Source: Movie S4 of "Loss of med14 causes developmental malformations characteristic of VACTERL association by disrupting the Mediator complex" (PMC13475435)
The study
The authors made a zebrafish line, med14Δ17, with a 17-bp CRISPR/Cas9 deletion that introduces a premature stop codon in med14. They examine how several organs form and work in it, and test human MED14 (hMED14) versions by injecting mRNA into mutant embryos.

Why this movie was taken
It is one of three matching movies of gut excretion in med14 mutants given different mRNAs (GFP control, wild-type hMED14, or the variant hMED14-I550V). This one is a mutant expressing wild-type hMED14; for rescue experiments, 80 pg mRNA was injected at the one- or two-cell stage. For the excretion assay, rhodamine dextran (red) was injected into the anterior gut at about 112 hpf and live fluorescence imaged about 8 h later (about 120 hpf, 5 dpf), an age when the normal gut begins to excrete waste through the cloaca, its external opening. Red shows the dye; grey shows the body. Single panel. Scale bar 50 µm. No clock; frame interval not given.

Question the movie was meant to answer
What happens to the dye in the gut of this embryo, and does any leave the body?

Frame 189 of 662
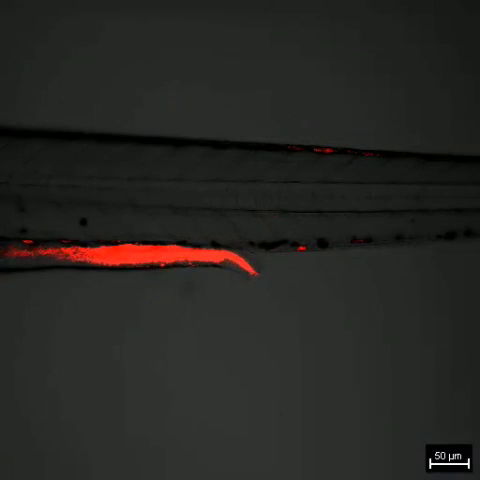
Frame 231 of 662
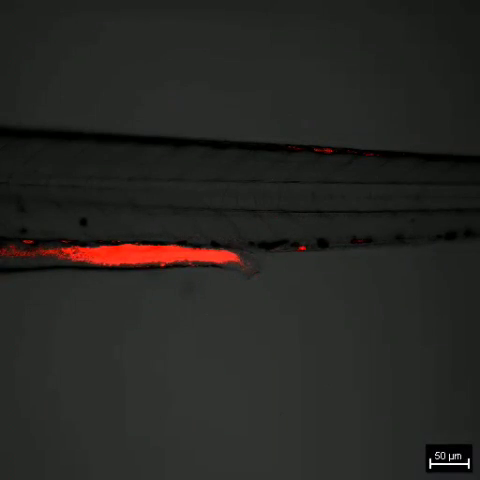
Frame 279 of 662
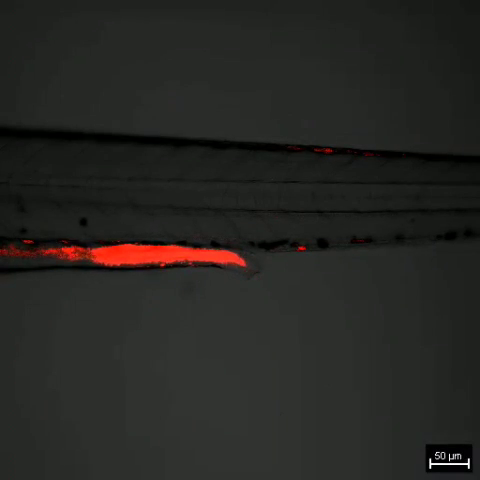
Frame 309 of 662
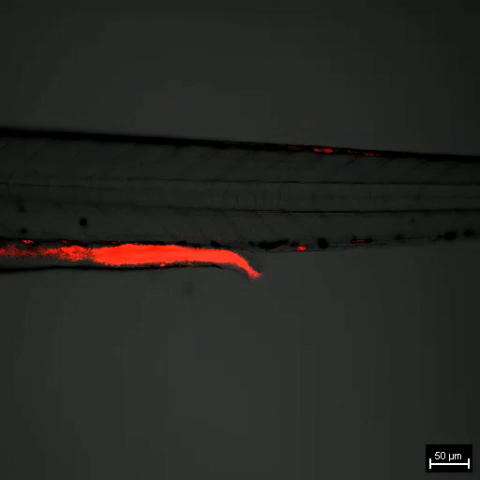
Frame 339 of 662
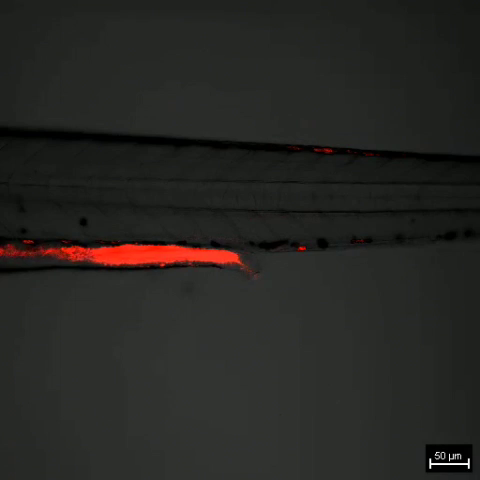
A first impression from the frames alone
Closure direction reverses: returns begin at the opening, while the probable release begins at the canal entrance. Seen: near 207 and 469-488 the stream thins near the opening and dye drains headward. Near 600-627 the stream first narrows at the canal entrance while the cap is still large, and the cap collapses last. Inference: the canal wall may have two motor programs, a headward closure that retains contents and a tailward one that expels them. The site where closure starts could decide between retention and release. There are few events and the wall is not resolved.

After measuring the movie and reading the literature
Gut outlet empties in two opposite orders
In one rescued zebrafish larva, dye drawn back into the gut cleared from the outlet's lips first in 7 of 7 cases, while in the only release (1 of 1) the end of the gut narrowed first and the lips emptied last; in the one normal fish filmed, however, the order did not predict whether dye was released.

The proposed meaning fails its best available test, so that comes first. If the end of the outlet that narrows first decided between holding and releasing waste, the wild-type fish should show it. It does not. Of 10 wild-type emptyings, 7 had a rise of dye outside, yet only 2 of those 7 showed narrowing of the terminal gut, and a third narrowing (88-98) had no rise. Only 3 of 10 emptied clearly entrance first and none clearly lips first. After the 93-98 narrowing the hindgut filled again with nothing new outside.

What is real is the pattern in this movie. In a mutant rescued with wild-type human MED14, dye enters the short curved outlet again and again. In 7 of 7 returns it cleared from the lips or tip toward the gut, although only 4 of these had reached the lips. In 1 of 1 release the terminal hindgut and entrance halved at about frame 605, mid-canal at 615 and the cap at 621. The large events keep their order at three cut-offs and by eye. Real pictures come about every six file frames, so the delay is about three pictures. A red halo appears outside and fades, which supports true release, but saturation forbids a volume budget. The entrance only halves, never shuts, and the last thread of the release itself withdraws lips first.

The terminal hindgut narrows from 14.2 to 6.3 pixels in the release and stays at 13.2 or more in all seven returns. I first took this as one tailward squeeze deciding the outcome. Wild type argues against that as a rule. In both fish the amount of dye at the opening tracks release better: 3028 against at most 1299 in the main movie, and in wild type 6 of 7 events with a rise had the largest caps. That link is nearly built in, since a large cap already lies outside. Withdrawal of a small filling from its tip needs no special program.

Mutants without effective rescue barely move dye at the outlet, so they cannot test order. The paper gives only stills and counts. The nearest work is zebrafish gut calcium imaging, with waves both ways around a bolus and expulsion; chick hindgut waves trigger cloacal contraction.

Seen: two orders of dye loss in one fish. Untested: muscle, wall, nerve, pressure. Two motor programs are not supported. My literature search covered open papers only. Several wild-type larvae with a wall marker and a known frame rate would be needed.

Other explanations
1. A single tailward contraction of the terminal hindgut decides release (about 25% for this fish; my first reading, now lowered). For: narrowing in 1 of 1 release and 0 of 7 returns in main; zebrafish gut muscle makes descending and ascending waves with expulsion of a bolus. Against: wild type, where it was neither necessary (absent in 5 of 7 outside rises) nor sufficient (present in 88-98 without one). Dye disturbances further forward (x 70-110, about 20, 268, 488) come at or before some fillings but not those peaking at 197 or 465.
2. Two canal-wall motor programs, headward to retain and tailward to expel (about 10%). For: 7 of 7 against 1 of 1. Against: one release in one fish; narrowing includes the terminal hindgut; entrance-first narrowing in wild type at 93-98 ends with dye back in the hindgut (S100-200 from 506k to 371k, then 574k; outside 1.62 to 1.69), close to the reader's own refuting case, though saturation prevents proof that canal dye itself flowed back; no clear lips-first return in wild type.
3. Active lip or sphincter closure in the returns (about 30%, can coexist with any of these). For: stepwise clearing with a thin thread left. Against: passive withdrawal gives the same picture; wall unresolved.
4. Compression, saturation or focus artefact as the whole cause (under 5%): order stable across cut-offs and visible by eye.

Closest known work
Nearest, opened in passages: PMC8821699, zebrafish larval gut calcium imaging. Same: waves starting at the oral side of a bolus and moving anally and orally, expulsion, anal movement (7.7 cycles/min) arrested by stimulating two nearby neurons. Different: no account in the passages read of which end of the outlet empties first in returns and releases. What is left as new is only that description, in one fish.
PMC10245550 (opened in passages): chick hindgut waves trigger cloacal contraction; no comparison of retained and expelled contents.
PMC8874353 (opened in passages): chick bidirectional waves and hindgut-cloaca coupling; same difference.
PMC8450359 (opened in passages): human sampling reflex lets the proximal anal canal fill without full expulsion; manometry review, not fish.
PMC13002558 (search summary only): human rectosigmoid brake with retrograde motor patterns.

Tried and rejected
Compression refresh as cause: rejected on timing. Cut-off dependence: rejected at three cut-offs. 'Entrance-first means release': fails in wild type, 88-98. 'A terminal-hindgut squeeze decides release', my own earlier reading: fails in wild type, probability lowered. 'Forward disturbances precede every filling': rejected. First mmc5 control box missed the gut; rerun on the right region. Outside dye in wild type is cumulative and the box is small, so small releases may be missed; event 37-39 starts on the tail of 30-36, so its narrowing baseline (15.3 px) is already low.

